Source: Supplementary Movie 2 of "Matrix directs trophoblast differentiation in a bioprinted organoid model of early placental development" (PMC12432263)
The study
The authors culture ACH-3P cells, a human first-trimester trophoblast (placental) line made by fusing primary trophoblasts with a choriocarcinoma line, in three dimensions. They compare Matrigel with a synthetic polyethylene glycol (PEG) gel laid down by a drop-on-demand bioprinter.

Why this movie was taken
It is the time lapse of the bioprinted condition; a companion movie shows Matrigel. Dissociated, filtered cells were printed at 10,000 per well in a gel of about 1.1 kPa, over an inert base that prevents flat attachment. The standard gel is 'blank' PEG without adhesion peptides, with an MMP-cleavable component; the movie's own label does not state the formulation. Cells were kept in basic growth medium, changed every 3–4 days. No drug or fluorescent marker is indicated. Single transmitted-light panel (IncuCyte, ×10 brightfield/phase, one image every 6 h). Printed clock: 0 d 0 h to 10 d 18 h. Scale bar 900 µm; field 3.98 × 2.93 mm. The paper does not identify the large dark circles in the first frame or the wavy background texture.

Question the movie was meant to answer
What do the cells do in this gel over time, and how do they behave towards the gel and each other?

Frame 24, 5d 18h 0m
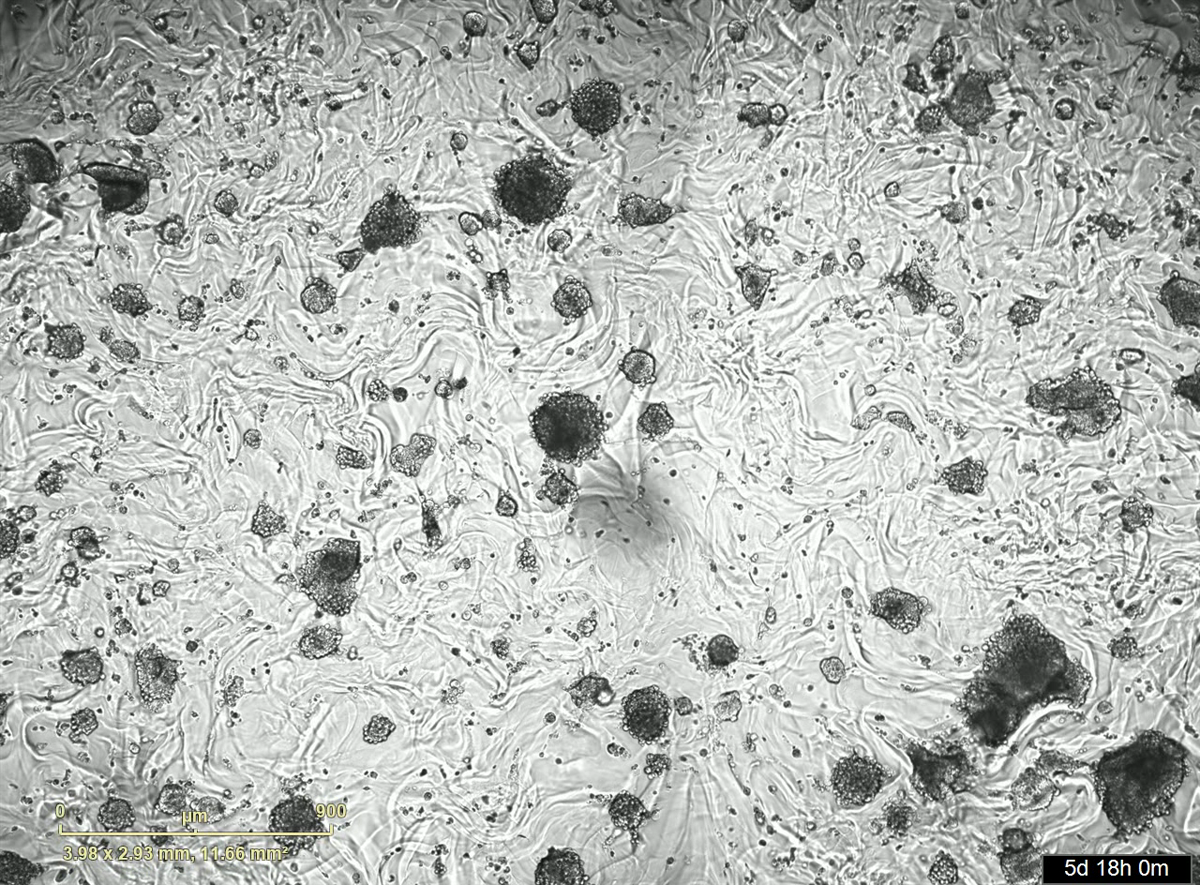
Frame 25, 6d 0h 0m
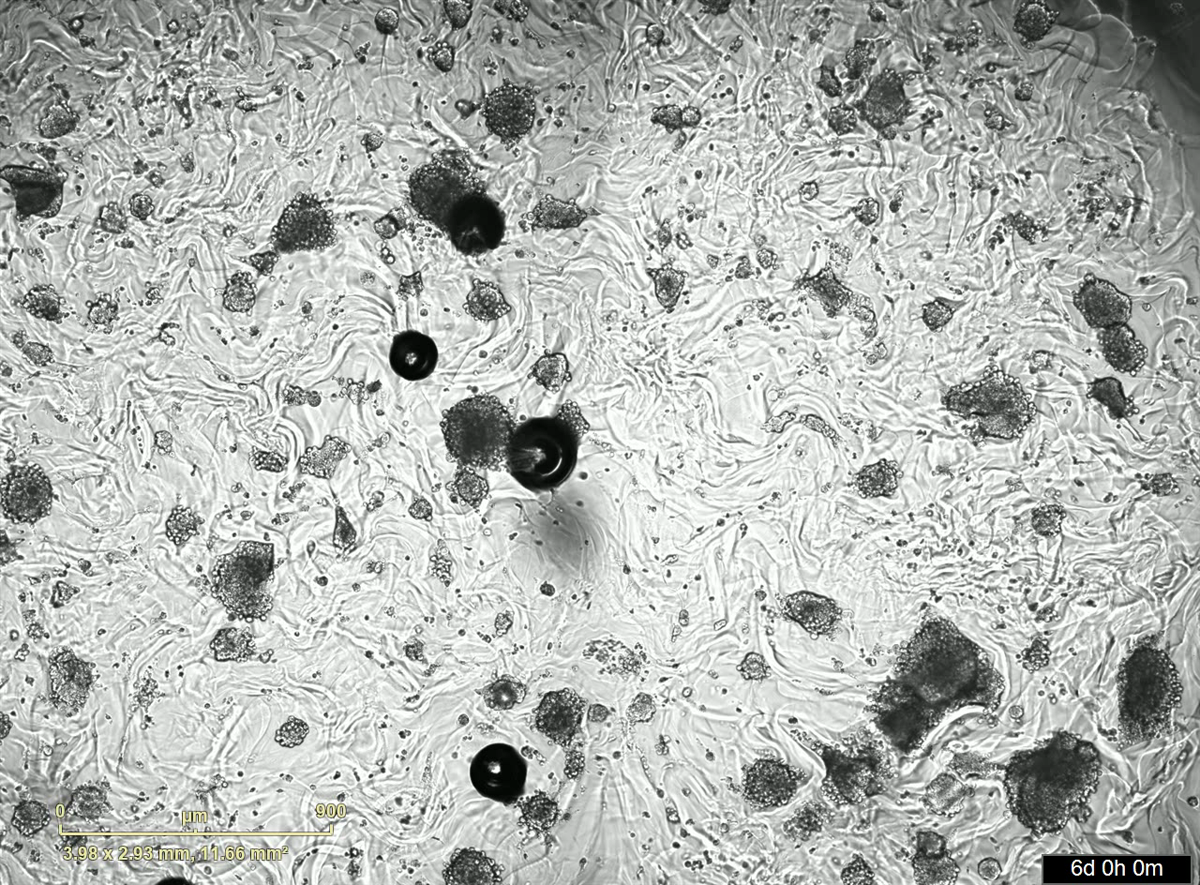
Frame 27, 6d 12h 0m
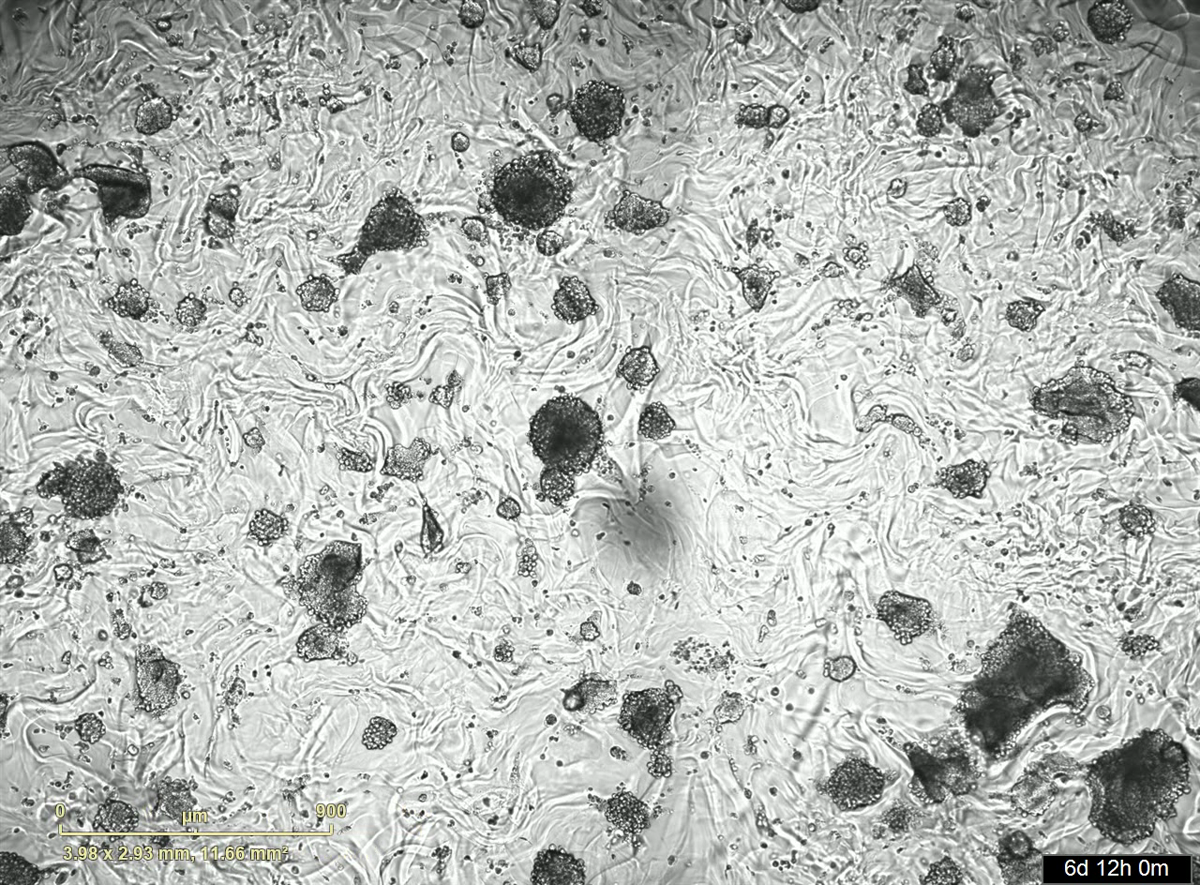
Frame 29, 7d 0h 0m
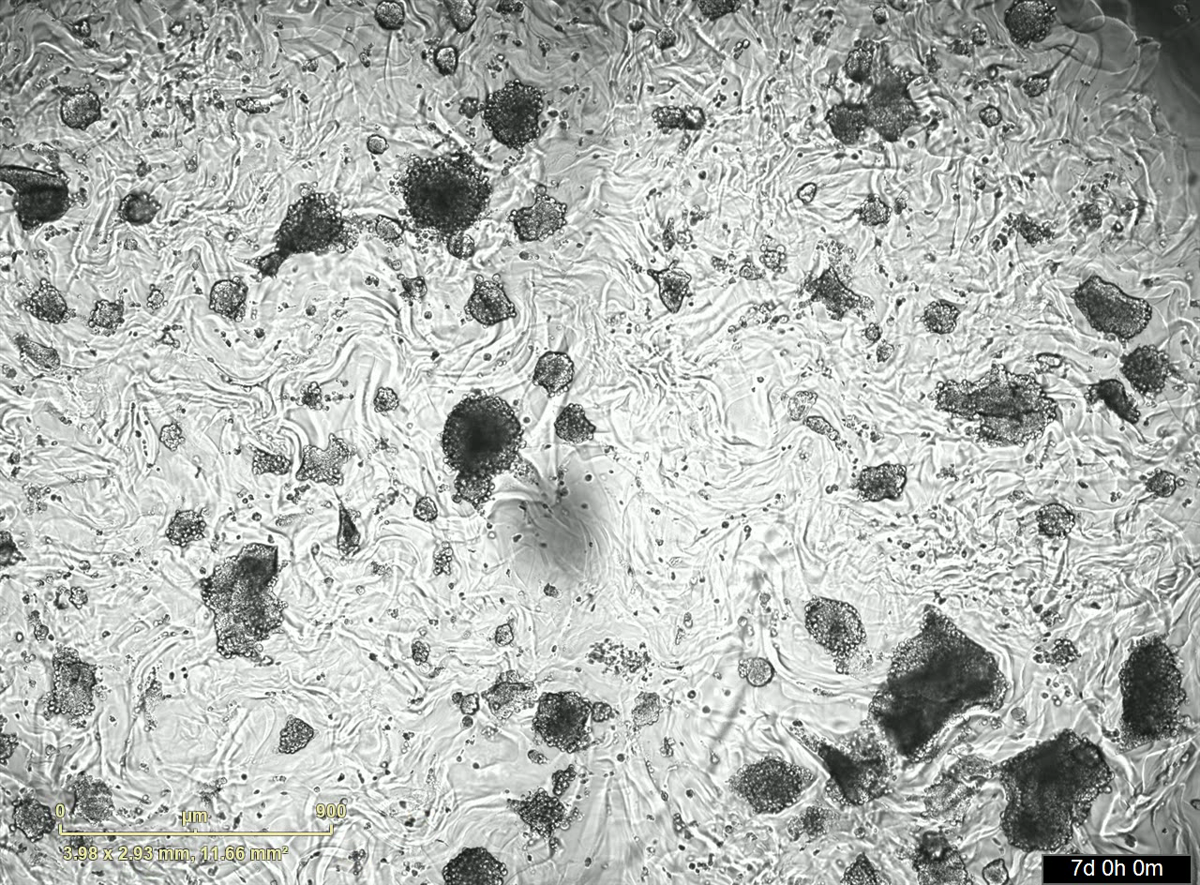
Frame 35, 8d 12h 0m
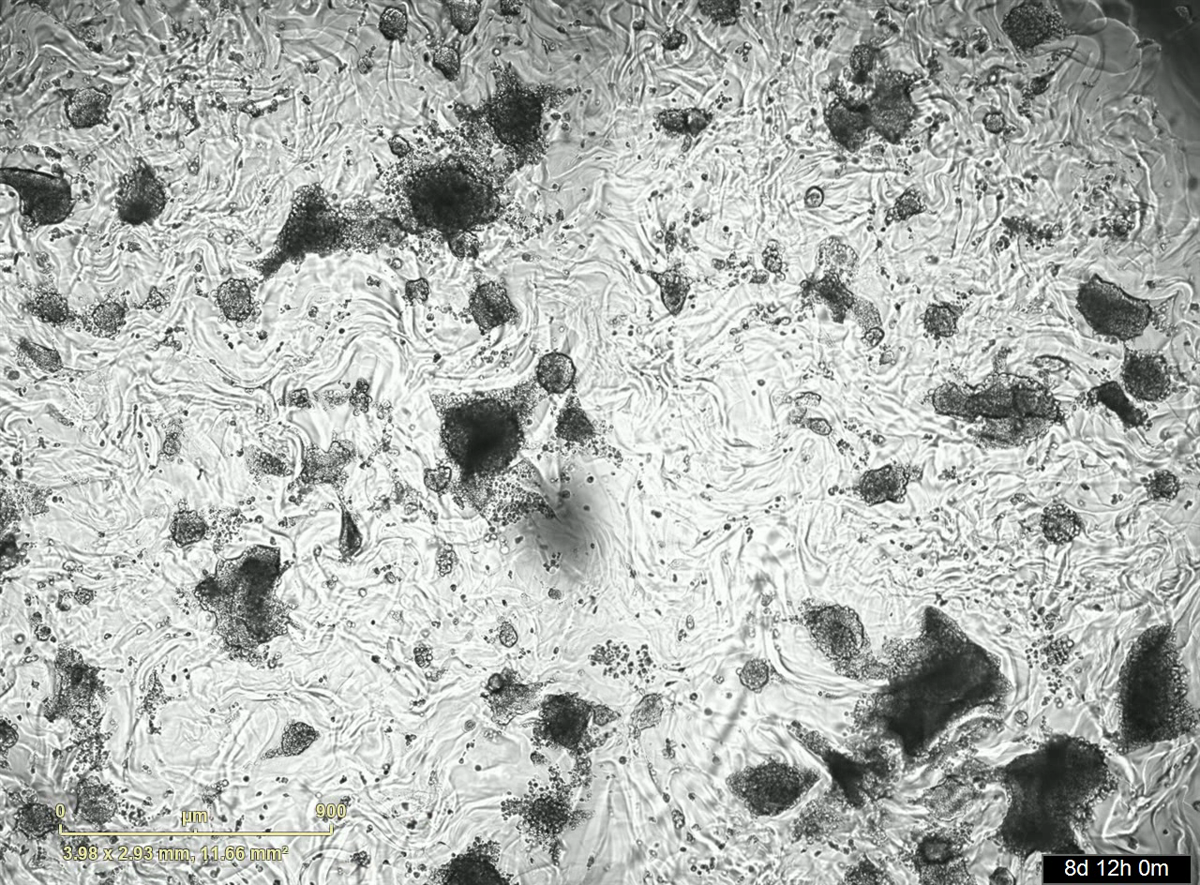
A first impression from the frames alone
A flat, angular body held in place for days contracts and is pulled into the large sphere as the skirt of loose cells appears. Seen: this body sits about 330-360 µm (centre to centre) from the large sphere, flattened and angular, through 7d 0h. By 7d 6h it has become compact and closer. By 7d 18h it is roughly 210 µm away with loose cells between the two, and by 8d 6h it no longer reads as a separate body. The gel texture around it does not move in the same way. Inference: release of an anchor followed by active pulling through the loose cells would explain shape and position changing together. This would mean that the rounded skirt cells, at least here, are alive and force-bearing rather than merely shed or dying, a question the notes leave open. Crawling of the body itself, or local gel softening, are alternatives. The notes do not describe this event.

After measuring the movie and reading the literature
A small placental organoid travels and fuses
In a printed gel, one small cluster of placental cells that had stayed nearly still for days moved about 150 µm through gel that did not visibly move and merged in the image with a larger organoid; no loose cells filled the gap ahead of it before it arrived, so they are unlikely to have hauled it in.

The mechanism cannot be tested in this file: there is no viability dye, depth stack, bead or inhibitor. What can be tested supports the movement and speaks against the proposed cause.

The event is real, and it is one event. A small elongated organoid right of the large upper one shifts only about 18 µm between 3.5 and 6.25 days, its right edge fixed from 4.5 days. It then moves left; centre distance falls from about 390-418 µm to 265 µm by 7d 12h. Outlines touch at 7d 18h and only a bulge remains by 8d 6h. Movement begins 12-18 h earlier than the reader stated, and the rounding follows onset. The gel moves about 1 µm while the body moves 146 µm, the largest of 100 tracks, although few gel patches in the narrowing gap were usable.

Pulling through loose skirt cells is unlikely. A fixed slice of the gap shows 0-4.3% change from background until the body itself enters, and no bridge is visible. A thin or out-of-focus link is not excluded. Loose cells later fill the vacated track, but the sphere's own skirt spreads there as well, so I no longer claim they were shed by the moving body. The event does not show that skirt cells bear force or are alive.

Anchor release is possible but not shown. A fixed edge with elongation was found in 45 of 72 long tracks, and only 3 of those bodies then moved more than 60 µm. No gel recoil was detectable. Nor is there evidence of attraction: 57 movers showed no bias toward larger neighbours, and only 2 of 22 candidate contacts followed travel of 100 µm or more. Matrigel bodies also shift, by up to 124 µm.

The most economical account is a living organoid that moves through existing spaces and fuses on contact. Fig. 1j, with an organoid in a star-shaped gel space, makes such spaces plausible. Passive drift in a fluid pocket, and depth overlap at the last step, remain open.

The source paper already says of this movie that organoids were 'invading through the matrix microenvironment, often fusing upon contact'. Fig. 4j shows angular organoids with nuclei strung from their corners, and Supplementary Fig. 1e shows cells leaving an organoid; neither shows this event. Migration followed by fusion is known in intestinal organoids and tumour clusters, and cable pulling in tumour aggregates. What is added is a measurement of a single instance.

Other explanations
1. Pulled in by skirt cells (the reader's), 7%. For: cable contraction pulls smaller into larger aggregates in tumour lines. Against: movement from 6.25-6.5 d while the gap slice shows 0-4.3% change to frame 29, with no bridge visible. A thin or out-of-focus link is not excluded.
2. Passive drift in a fluid pocket, perhaps after handling, 18%. For: onset 6-12 h after bubbles at 6d 0h, undeformed gel. Against: steady for about 36 h while nearby debris stays still; only a weak rise in the fastest steps across bodies.
3. Depth overlap rather than fusion, 15%, final step only. For: one plane; a small neighbour beside the sphere keeps its outline until about frame 36. Against: outlines vanish and a bulge remains.
4. Gel flow or softening carrying the body, under 5%. Against: folds move about 1 µm, though gap patches are few.
5. Long-range attraction, 8%. Against: 14 movers strongly toward, 12 strongly away, of 57 (p 0.65). The test is coarse and would miss a weak bias.

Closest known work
Nearest: PMC12432263 (source, opened), same movie, invasion and fusion on contact stated. Left as new: only measurements of one event.
PMC6514079 (opened): about one in ten intestinal organoids migrates in Matrigel at 10-20 µm/h and fuses on collision; ROCK inhibitor prevented fusion, not all migration. Differs: tissue, gel, speed (here about 5 µm/h).
PMC10483614 (opened): cancer clusters migrate toward each other using protrusions and myosin II. Differs: directional as a population; not found here.
PMC5338862 (opened): cables of facilitator cells pull smaller aggregates into larger ones, the closest match to the reader's mechanism. No cable seen here.
PMC10189430 (abstract only): spheroid migration and fusion depend on gel viscoelasticity and ROCK/Rac1.

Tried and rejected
Registration drift: rejected. My own 'cells shed in its track' claim: weakened. The first spot counts were confounded; with fixed windows the track does fill and an island of cells separate from the sphere lies behind the body in frames 32-34, but the sphere's own skirt spreads there too and control areas rise, so origin is open. Body-patch positive control failed. Attraction to larger neighbours: none. Gel recoil at release: none above noise. Medium-change trigger: weak and confounded by bubbles. Pinned edge as predictor: 3 of 45. Frame 45 repeats frame 44.

